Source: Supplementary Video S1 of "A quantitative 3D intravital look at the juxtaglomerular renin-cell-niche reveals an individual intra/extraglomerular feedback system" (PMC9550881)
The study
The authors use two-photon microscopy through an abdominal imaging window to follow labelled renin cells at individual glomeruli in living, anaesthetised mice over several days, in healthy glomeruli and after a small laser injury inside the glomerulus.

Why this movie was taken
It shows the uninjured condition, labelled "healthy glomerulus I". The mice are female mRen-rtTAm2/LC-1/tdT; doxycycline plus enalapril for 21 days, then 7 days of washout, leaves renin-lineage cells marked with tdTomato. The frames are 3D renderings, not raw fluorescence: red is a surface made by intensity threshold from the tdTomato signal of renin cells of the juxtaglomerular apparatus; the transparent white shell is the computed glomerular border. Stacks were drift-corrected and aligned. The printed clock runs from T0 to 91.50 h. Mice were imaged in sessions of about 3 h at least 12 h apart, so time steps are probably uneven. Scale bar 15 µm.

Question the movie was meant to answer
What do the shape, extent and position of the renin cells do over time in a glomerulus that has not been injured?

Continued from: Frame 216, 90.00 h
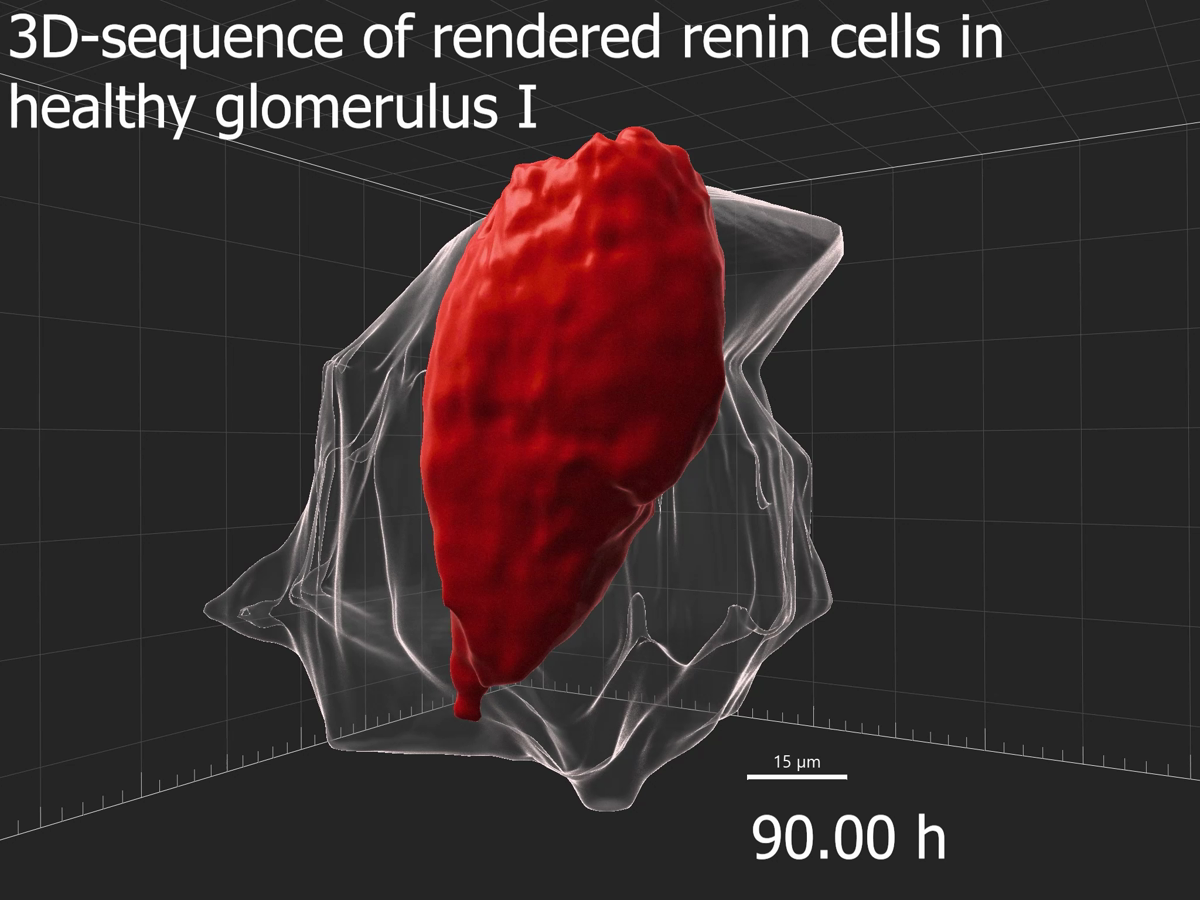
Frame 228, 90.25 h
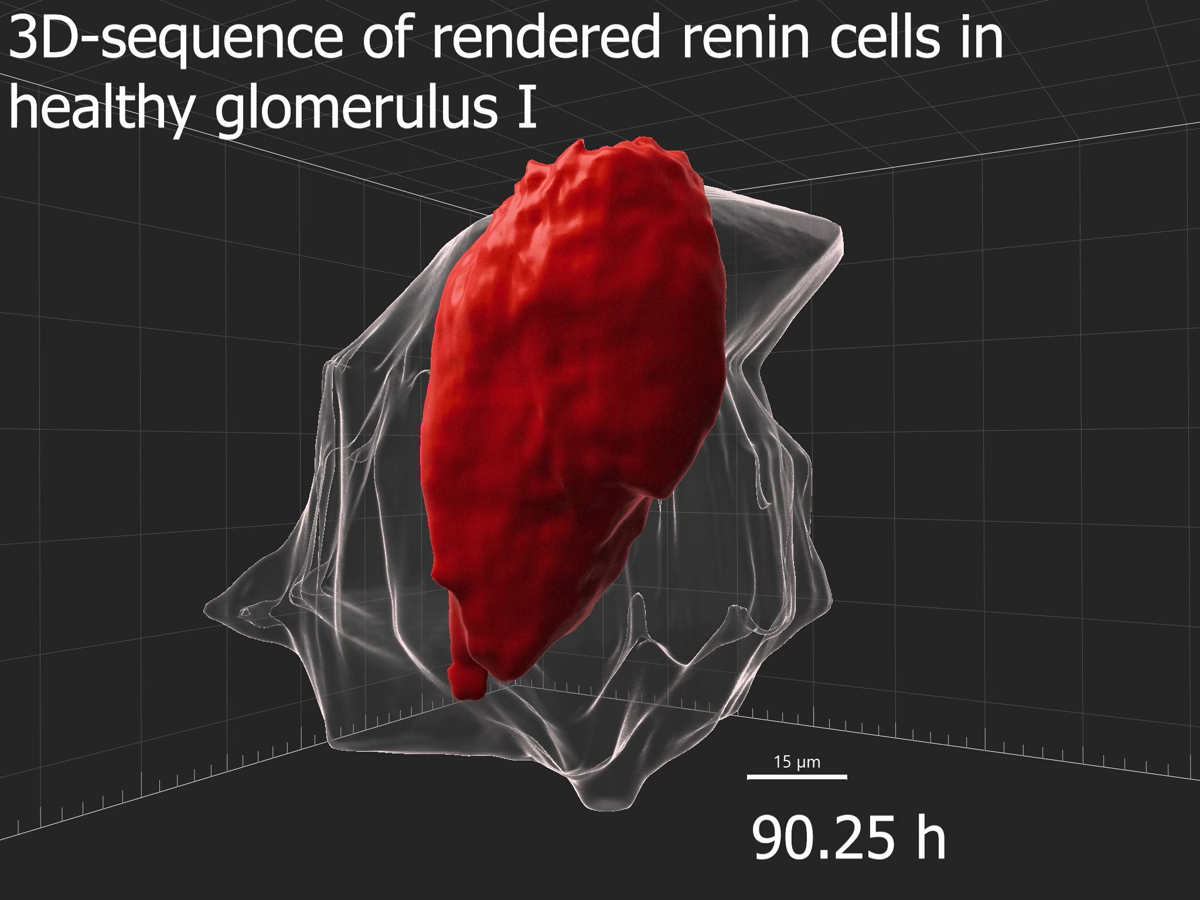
The renin cells stay as one connected group at the vascular pole, and both ends draw back slightly rather than spreading. The slender inner projection loses about 3 µm of reach, the outer crest loses 1-2 µm and the main taper hardly moves. No labelled cell detaches, so the third session still gives no sign of advance into the mesangium.

The projection now emerges beneath a small ledge and ends in a broader, rounded tip, so it looks more distinct from the taper. It may be a separate thin labelled cell lying alongside the group, but tdTomato near threshold could produce the same gap. The crease beneath the larger lobe also deepens, as at earlier times, perhaps marking a boundary between cell clusters. Slight wall contraction or weaker detection could explain these changes.

The surface changes about midway through the 90.25 h reading, so its exact time is uncertain.

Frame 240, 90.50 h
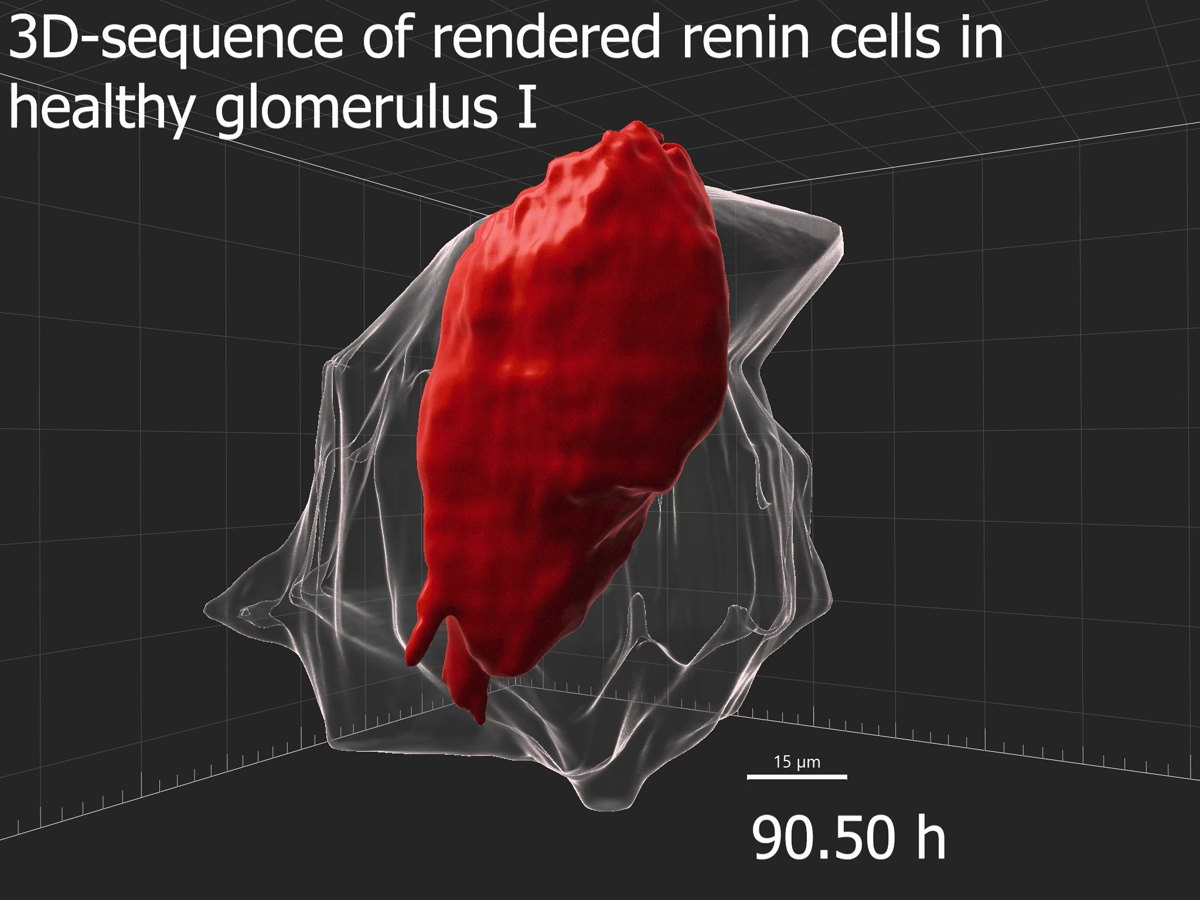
The renin cells still form one connected group at the vascular pole, but their inner edge now forks. The slender projection regains 3-4 µm, cancelling its last retreat, and turns pointed. The small ledge above it is replaced by a second spur that reaches about 10 µm deeper, angled toward the nearby glomerular border. The main taper beside them barely moves, so the group has not advanced as a whole.

A mural cell crawling this far in roughly 15 minutes, the spacing the clock implies, is unlikely. A fine process could extend faster, but thin, dim tdTomato crossing the threshold is at least as likely; only persistence in later stacks would favour a real process. The outer end gains 2-3 µm as a peak while one shoulder draws in by a similar amount, within earlier variation.

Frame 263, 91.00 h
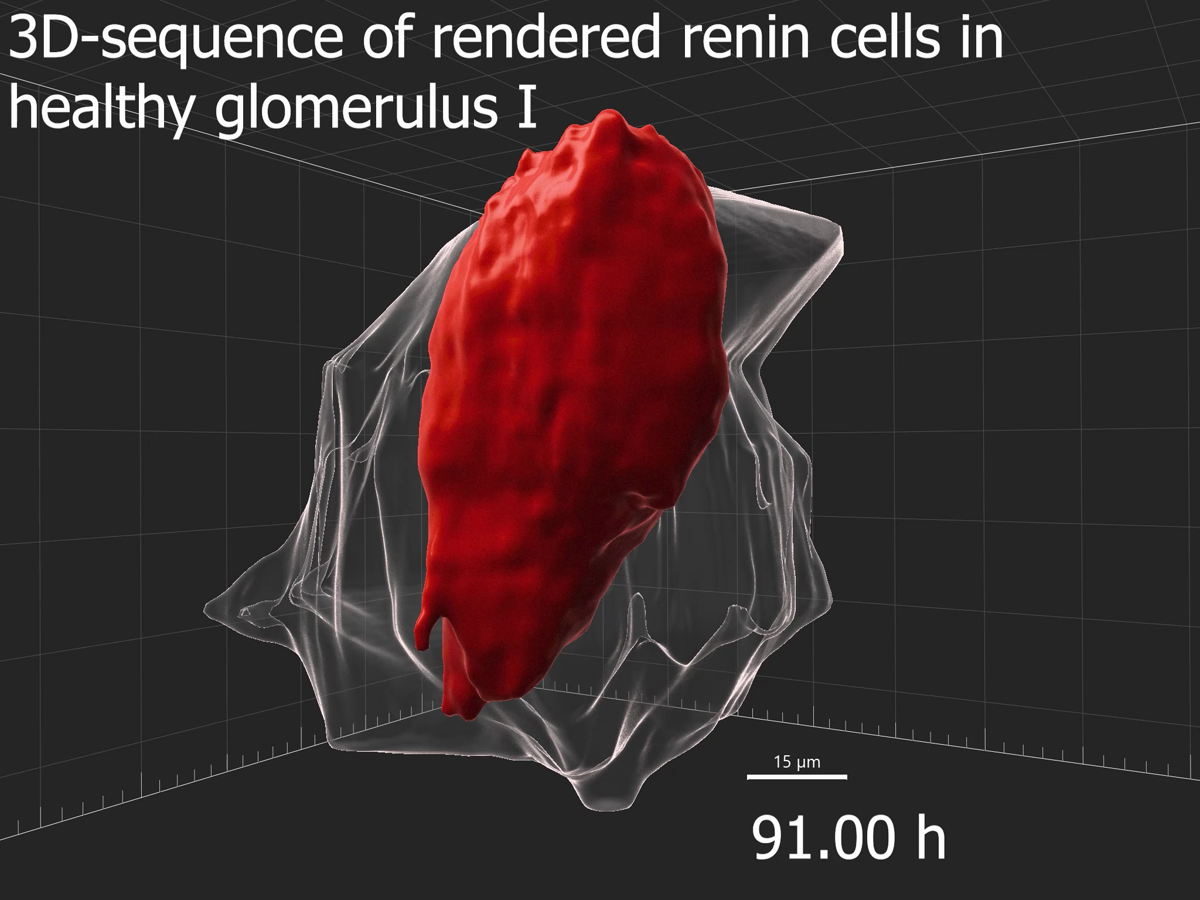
The renin cells remain one connected group at the vascular pole, and the fork at their inner edge persists in a new, distinct surface. The second spur survives but shortens by 2-3 µm and curls slightly, so a one-stack error is less likely and a thin labelled cell or process somewhat more so. It is not growing steadily toward the glomerular border. The slender projection beside it turns from pointed to blunt and shifts 2-3 µm sideways, with almost no change in depth.

The main taper reaches roughly 4 µm deeper while the outer crest gains about 2 µm and moves sideways. Lengthening at both ends does not fit whole-group migration into the tuft; wall relaxation or brighter tdTomato detection could explain it. Each gain lies within earlier variation, but together they bring the projected area to about 33% above T0, so the larger extent is being maintained across the session, with the taper itself still short of its deepest earlier reach.

The forked surface first seen under 90.50 h lasts only briefly into the 90.75 h reading before this one replaces it, and this one then continues under 91.00 h, so the match between them is a repeat, not added evidence of stability.

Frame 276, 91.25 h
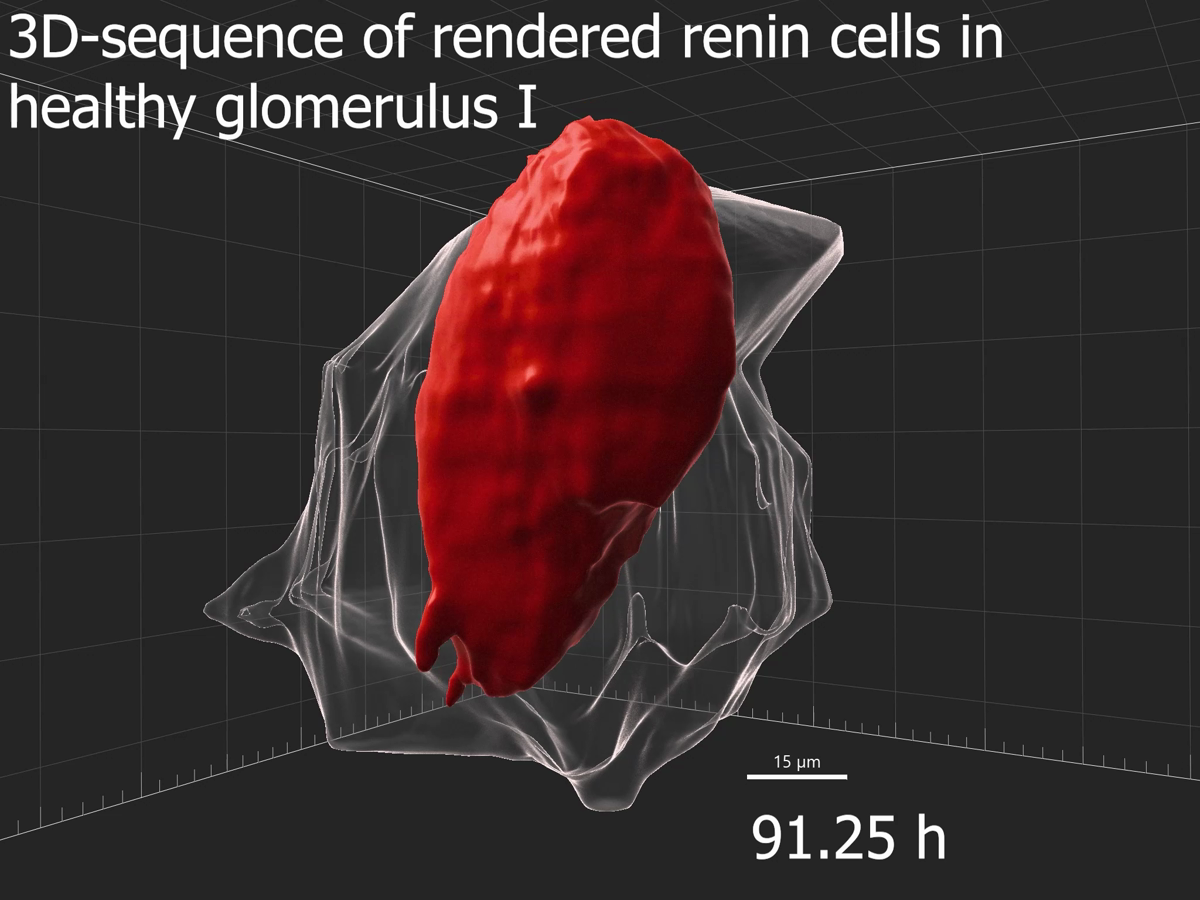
The renin cells stay as one connected group at the vascular pole, while the second spur on their inner edge disappears and then returns at nearly the same site. When it vanishes, the slender projection also shortens by about 4 µm, leaving almost a single taper. When the spur returns, it reaches 3-4 µm deeper than before, while the other projection is thinner. A process could retract and regrow, but recurrence at the same place better fits a dim labelled cell or process whose tdTomato drifts across the threshold. The fork is therefore intermittent, although its return hints at real structure there.

The outer end rises to a peak, then rounds off about 2 µm shorter, and the main taper ends close to its earlier depth, so the group has not moved into the tuft. A small knob appears on its exposed face, too small to imply division. The unforked surface spans both clock readings, so the stack times remain uncertain.

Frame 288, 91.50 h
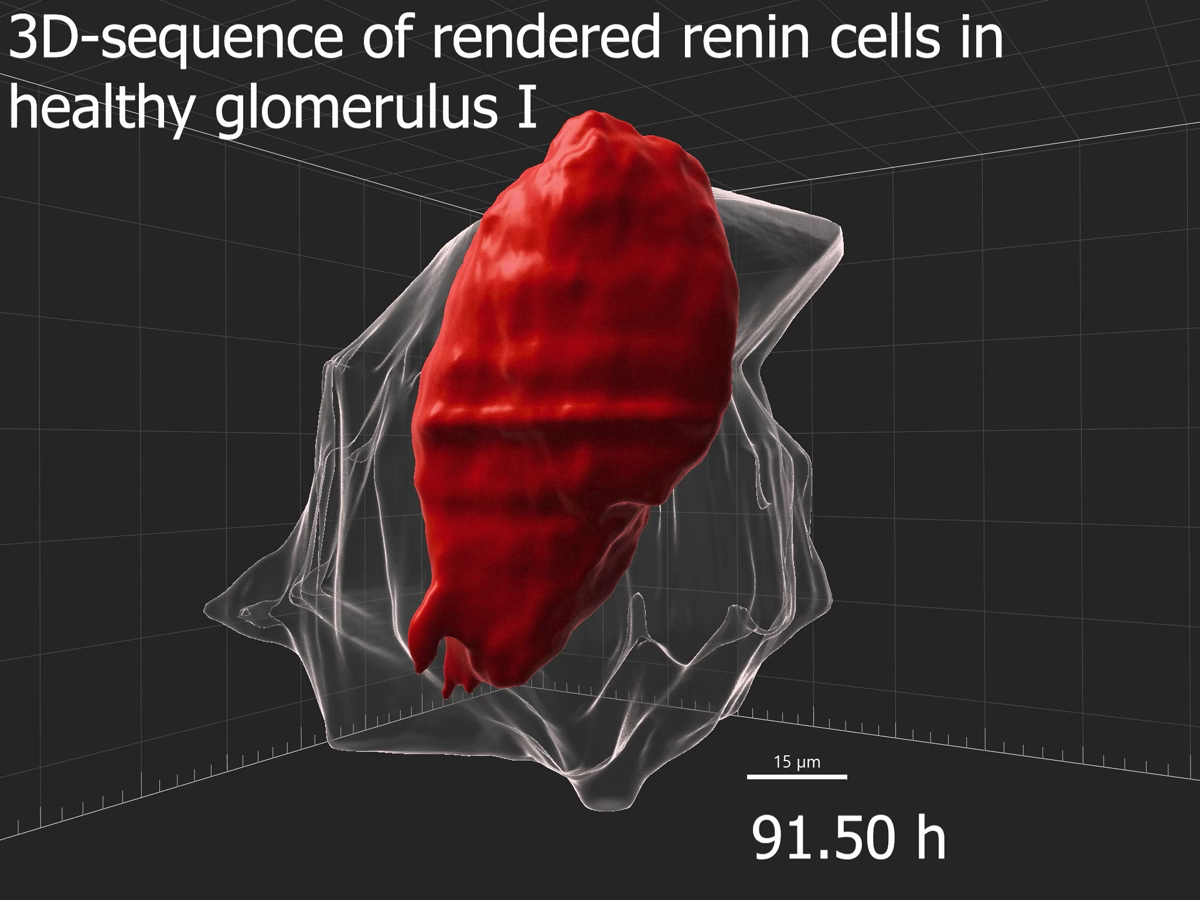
The renin cells remain one connected group at the vascular pole, and the fork at their inner edge survives into another distinct surface. The second spur broadens at almost the same depth, while the slender projection frays into small points and withdraws about 1 µm. Repeated signal at these sites makes thin, dimly labelled cells or processes more likely, but neither spur is advancing. The main taper retreats 1-2 µm and the outer end gains about 1 µm as a narrow peak, all within earlier variation.

The knob on the exposed face vanishes, so it was not a cell budding off. The straight ridge now crossing the whole group probably reflects breathing between optical sections, not a constricted arteriole.

Over about four days, the labelled cells have not visibly detached or spread through the tuft. Their outline has fluctuated, but it has also stayed larger than at the start: projected area is about 33% above T0 and the middle is about 8 µm wider. This fits a resident population without injury that either enlarges locally or becomes more completely detected; one thresholded view cannot separate growth, division or cell turnover from a brighter signal.

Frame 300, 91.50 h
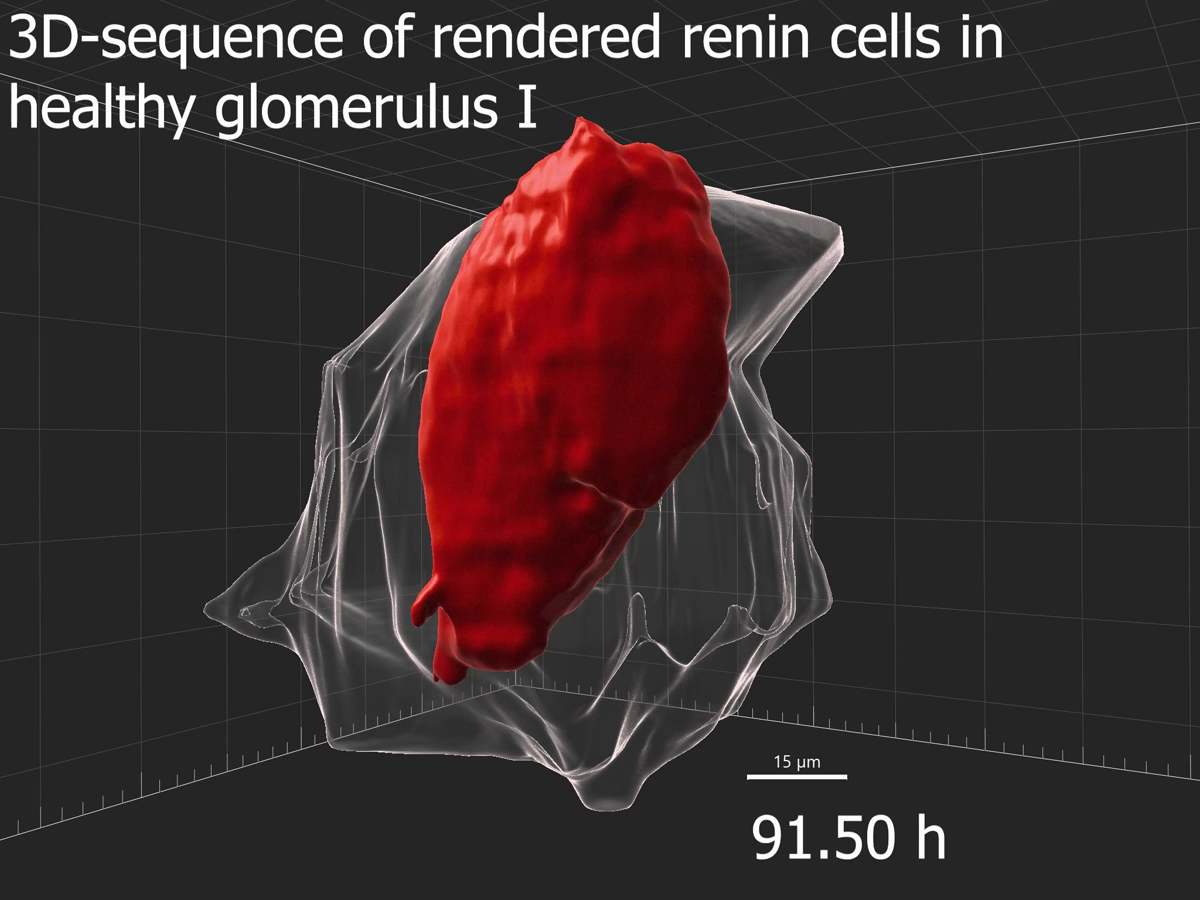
The renin cells remain one connected group at the vascular pole, but their detectable edge draws in almost everywhere: the outer end and the flank facing the middle of the glomerulus by 1-2 µm, the main taper by 2-3 µm. The second spur loses most, about 7 µm, leaving a thin stub, while the slender projection's frayed points become one rounded tip about 2 µm shallower. Thin structures shrinking most fits dim tdTomato slipping below threshold, though process retraction or slight arteriolar constriction could contribute. Neither spur is invading the tuft.

The straight ridge across the group vanishes, supporting breathing between optical sections over a lasting constriction. The crease beneath the larger lobe sharpens again, as expected if cell clusters meet there.

Even after this loss, the group's projected area is about 23% above T0 and its middle is about 7 µm wider, yet the main taper ends 2-3 µm short of its T0 depth. The lasting change is therefore broadening, not advance into the tuft. The surface changes again while the clock still reads 91.50 h, so the final reading covers more than one stack. Without injury, these cells show no visible departure from the pole.

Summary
Renin cells sit in the afferent arteriolar wall at the vascular pole, where they sense pressure, salt and sympathetic signals and release renin. tdTomato permanently marks the lineage, so it reports where these cells and their descendants are, not current renin production. Enalapril probably enlarged the marked population beforehand.

From T0 to 91.50 h the cells stay in one connected group, overshooting the glomerular border at the presumed pole and tapering alongside or into the tuft; this view cannot resolve depth. The group enlarges stepwise. By 17.25 h the inner end reaches about 5 µm deeper, near 18.00 h the outer end gains about 6 µm, and by 49.00 h the inner end is about 10 µm deeper than at T0. Projected area is then about a quarter above T0. Around 49.50 h the labelled region shrinks at every edge, back to nearly its T0 size and two-lobed form, then recovers in the next distinct surface and stays broad, about 42 µm across its middle instead of 35 µm. A slender inner projection then appears and persists, and a second spur comes and goes after 90.50 h. At the end, projected area is about 23% above T0, but inner reach nearly matches T0. The movie shows 26 distinct surfaces under 23 clock readings, so a printed time may be off by up to about three stacks.

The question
Without injury, the renin cells keep their position and connected, elongated form for about four days, and no labelled cell visibly detaches or spreads through the tuft. Their extent is not constant: most later outlines are 20-33% larger in projection than at T0, mainly because the group broadens, with short-term fluctuations of several micrometres, sometimes more than 10. The supplementary table for this glomerulus also lists a plotted area rising to 141% of T0, whereas healthy glomerulus II ends at 103%, so the gain may not be general. T0, 18.25 h and 91.50 h show the constant position; 49.50 h shows the largest fluctuation; 90.50 and 91.50 h show the inner projections.

In the companion movie of an injured glomerulus, labelled cells send large lobes into the tuft toward the lesion by the 68.5 h reading, and projected area roughly triples by 90 h. Here the change is far smaller and not directed inward. The movie answers the question for position, and only partly for extent: one viewpoint and a thresholded surface hide depth, cell number, turnover and dim cells, and brighter tdTomato could mimic growth.

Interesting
First, the group broadens by about 7 µm, and the crease beneath its larger lobe lies roughly 11 µm deeper late in the movie than at T0. Cells might enlarge, divide or rearrange in place. However, at the 49.50 h shrinkage the lobe edge returns to its T0 position, which suggests a constant bright core with a dim rim that is detected variably. My confidence in real growth is low to moderate. Raw stacks at several thresholds, with a stable reference fluorophore, a nuclear reporter or multicolour labels, would test it.

Second, the slender inner projection lasts from late 49.75 h to 91.50 h, with an intermittent spur beside it. It could be a dim mural cell or a process toward the mesangium. I am moderately confident the structure is real, with low confidence in its identity. Staining for mesangial and smooth muscle markers would help.

Third, the shrinkage near 49.50 h reverses in the next surface, which also loses the strong cross-ridges, so imaging conditions probably changed between them. Detection loss is likelier than arteriolar constriction. Imaging vessel diameter with a plasma dye would separate them.

